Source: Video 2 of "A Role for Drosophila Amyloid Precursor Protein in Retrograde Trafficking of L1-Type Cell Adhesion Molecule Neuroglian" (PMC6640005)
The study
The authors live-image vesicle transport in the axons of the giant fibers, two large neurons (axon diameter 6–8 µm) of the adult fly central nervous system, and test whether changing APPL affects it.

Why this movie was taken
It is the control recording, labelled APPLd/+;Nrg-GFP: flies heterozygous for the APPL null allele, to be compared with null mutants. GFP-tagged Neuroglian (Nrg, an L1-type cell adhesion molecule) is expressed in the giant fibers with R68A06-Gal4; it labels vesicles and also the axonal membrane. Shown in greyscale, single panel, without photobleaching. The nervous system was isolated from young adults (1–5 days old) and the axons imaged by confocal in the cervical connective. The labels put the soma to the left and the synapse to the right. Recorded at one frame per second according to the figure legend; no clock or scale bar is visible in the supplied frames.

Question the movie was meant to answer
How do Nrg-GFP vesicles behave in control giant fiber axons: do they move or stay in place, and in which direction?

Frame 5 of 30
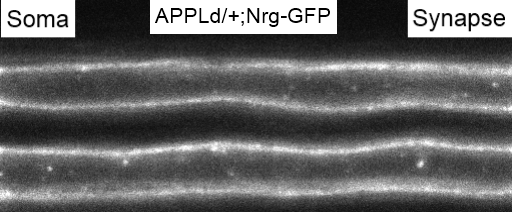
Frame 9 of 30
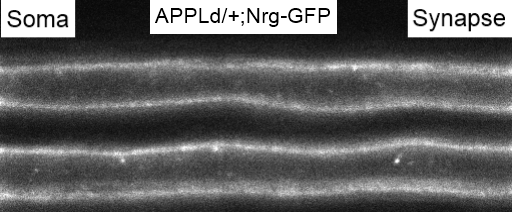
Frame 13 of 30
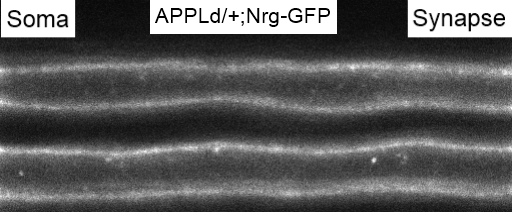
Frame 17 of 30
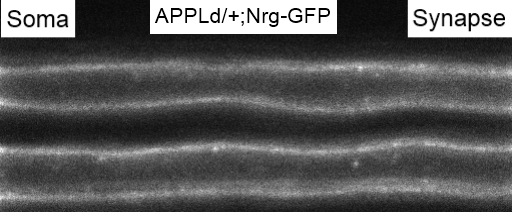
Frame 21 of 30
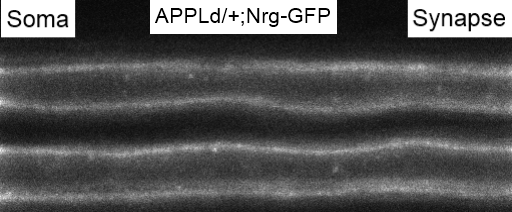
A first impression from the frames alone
Two neighbouring vesicles may reverse together, as if sharing a moving track. Seen: the brighter vesicle stops its somaward run, steps synapseward in frames 12–14, stalls, and begins to return by frame 17. The fainter neighbour on its synaptic side also goes outward and turns back within about the same seconds. From frame 14 to 17 their spacing looks nearly constant. A third vesicle near the inner membrane of the same fiber moves somaward meanwhile, and membrane outlines stay put, so the whole axon did not slide. Inference: the pair may ride one microtubule that slides or is tugged, or be joined by one membrane. That differs from the independent tug-of-war on each vesicle assumed in the notes. Two tracks are too few to exclude coincidence.

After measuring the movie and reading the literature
Two neighbouring vesicles turned together once, shared track unproven
In a living fly nerve fibre one pair of neighbouring vesicles moved outward and turned back in the same second, but the gap between them changed and they moved oppositely just before, so a single rigid shared track is very unlikely and chance remains the simplest explanation.

No film here shows microtubules, so a moving track cannot be tested directly. What can be tested is whether two vesicles kept together and whether near neighbours generally do.

Giant fiber axons carry Neuroglian vesicles mostly toward the soma, but single vesicles often stop and step back. In the upper fiber, one pair looked joined. Between frames 12 and 15 the bright vesicle moved 17 px and the faint one 12 px toward the synapse; both turned at frame 15 and drifted somaward until about frame 22. Their spacing was steady to 0.7 px in frames 14-17. Outlines drifted by no more than 0.7 px, and a vesicle across the axon moved somaward meanwhile. The joint turn is real.

A single rigid carrier is not supported. From frame 8 to 12 the two moved in opposite directions. The gap went from 1 to 24 px and back to 8 px, with one-second changes of 7 and 4.6 px, far beyond fit error. Steps were unequal even within the episode. The vesicles also lay about 7 px, over a micron, apart across the axon. The reader's own refutation criterion, changing spacing, is met.

A looser coupling is harder to exclude. Velocity correlation is 0.70 over ten seconds but 0.36 over all shared frames. In five Nrg movies, the best ten-second correlation averaged 0.00 in 10 close pairs and 0.07 in 239 distant pairs, so nearness does not raise it. Values near 0.7 arise in 11 of those 239 distant pairs. Against this reading, a strict joint out-and-back occurred in 1 of 10 close pairs, this one, and only 1 of 239 distant pairs; so the overlap is unusual, though the criteria were chosen after seeing it. When I added shared motion of 4 px/s to real pairs, the test reached 0.7 in only about half. Ten close pairs are too few to exclude a weak or occasional effect.

No close pair in S4, S6 or S8 repeated the event (0 of 21); S3 and S9 offered no close pair.

The paper counts flux and stationary vesicles; Fig. 2A erases timing and Fig. 2B shows unanalysed zigzags. Velocity changes of these vesicles are known. Bound cargo pairs that make U-turns stay within about 350 nm, unlike these. Carriage by moving microtubules is already proposed.

I judge independent bidirectional motion about 78% likely and a loosely shared moving bundle about 12%. Seen: tracks, spacing, counts. Untested: motors, microtubules, tethers. The claim covers this one pair only.

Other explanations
1. One rigid sliding microtubule carrying both as passive cargo: about 3%. For: frames 14-17 (a 4-frame steady gap while both move is not rare, 24 of 239 distant Nrg pairs). Against: 7 px gap change in one second; vesicles on lines 1.1-1.4 µm apart.
2. Moving microtubule bundle or local shear adding a shared component to independent motor motion: about 12%. For: r=0.70 in frames 12-22, common apex, rarity of joint out-and-back in distant pairs. Against: V3 across the axon does not share it (a thin bundle is still possible); 9 other close Nrg pairs show no joint out-and-back. Not excluded.
3. Elastic membrane tether or one tubular compartment: about 3%. For: nearly equal x at frame 8. Against: 10.6 px apart in y then, no bridge seen, gap stretches to 24 px.
4. Shared local roadblock or local signal to motors: about 3%. Inward turns are at 365 and 380 px, not one place; a timed signal is not testable here.
5. Stage or tissue movement, duplicated frames: about 1%.

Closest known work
Nearest opened: PMC5570280 (Kudumala 2017, passages), same axon and cargo; bright slow Nrg vesicles frequently change velocity. No pairwise motion found in the passages read.
PMC10645962 (passages): paired cargoes in COS-7 cells move coherently and make a U-turn together, separation varying no more than about 350 nm, so judged physically bound. Here the gap is larger and varies by microns.
PMC13015778 (passages): review proposing cargo co-migration with moving microtubules; cites Kulic et al. 2008, the likely direct precedent, which was not readable and stays a lead.
PMC11051062 was opened by a mistaken id and is irrelevant.
Left as new: nothing established, only one unrepeated joint turn.

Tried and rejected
Rigid coupling (spacing), global drift (registration), duplicated frames. Lag correlation over frames 8-23: 0.36 at lag 0, 0.48 at lag +1, so no sharp zero-lag peak. Close versus distant pair correlation in six movies; the tracker recovered V1, V2 and V3 with the frame-15 turns of V1 and V2. It makes false tracks near bright membranes early in the main film and at the bleach edge of S4; S4 tracks reaching that edge were excluded in checks. Close-pair classes differ slightly: by window in a check (11 close Nrg, 2 of 19 close LAMP1 with r of 0.7 or more), by whole overlap in a check (10 close Nrg; 1 of 14 close LAMP1). S4's turns near x 55-77 fall at different times, so are not co-reversal.

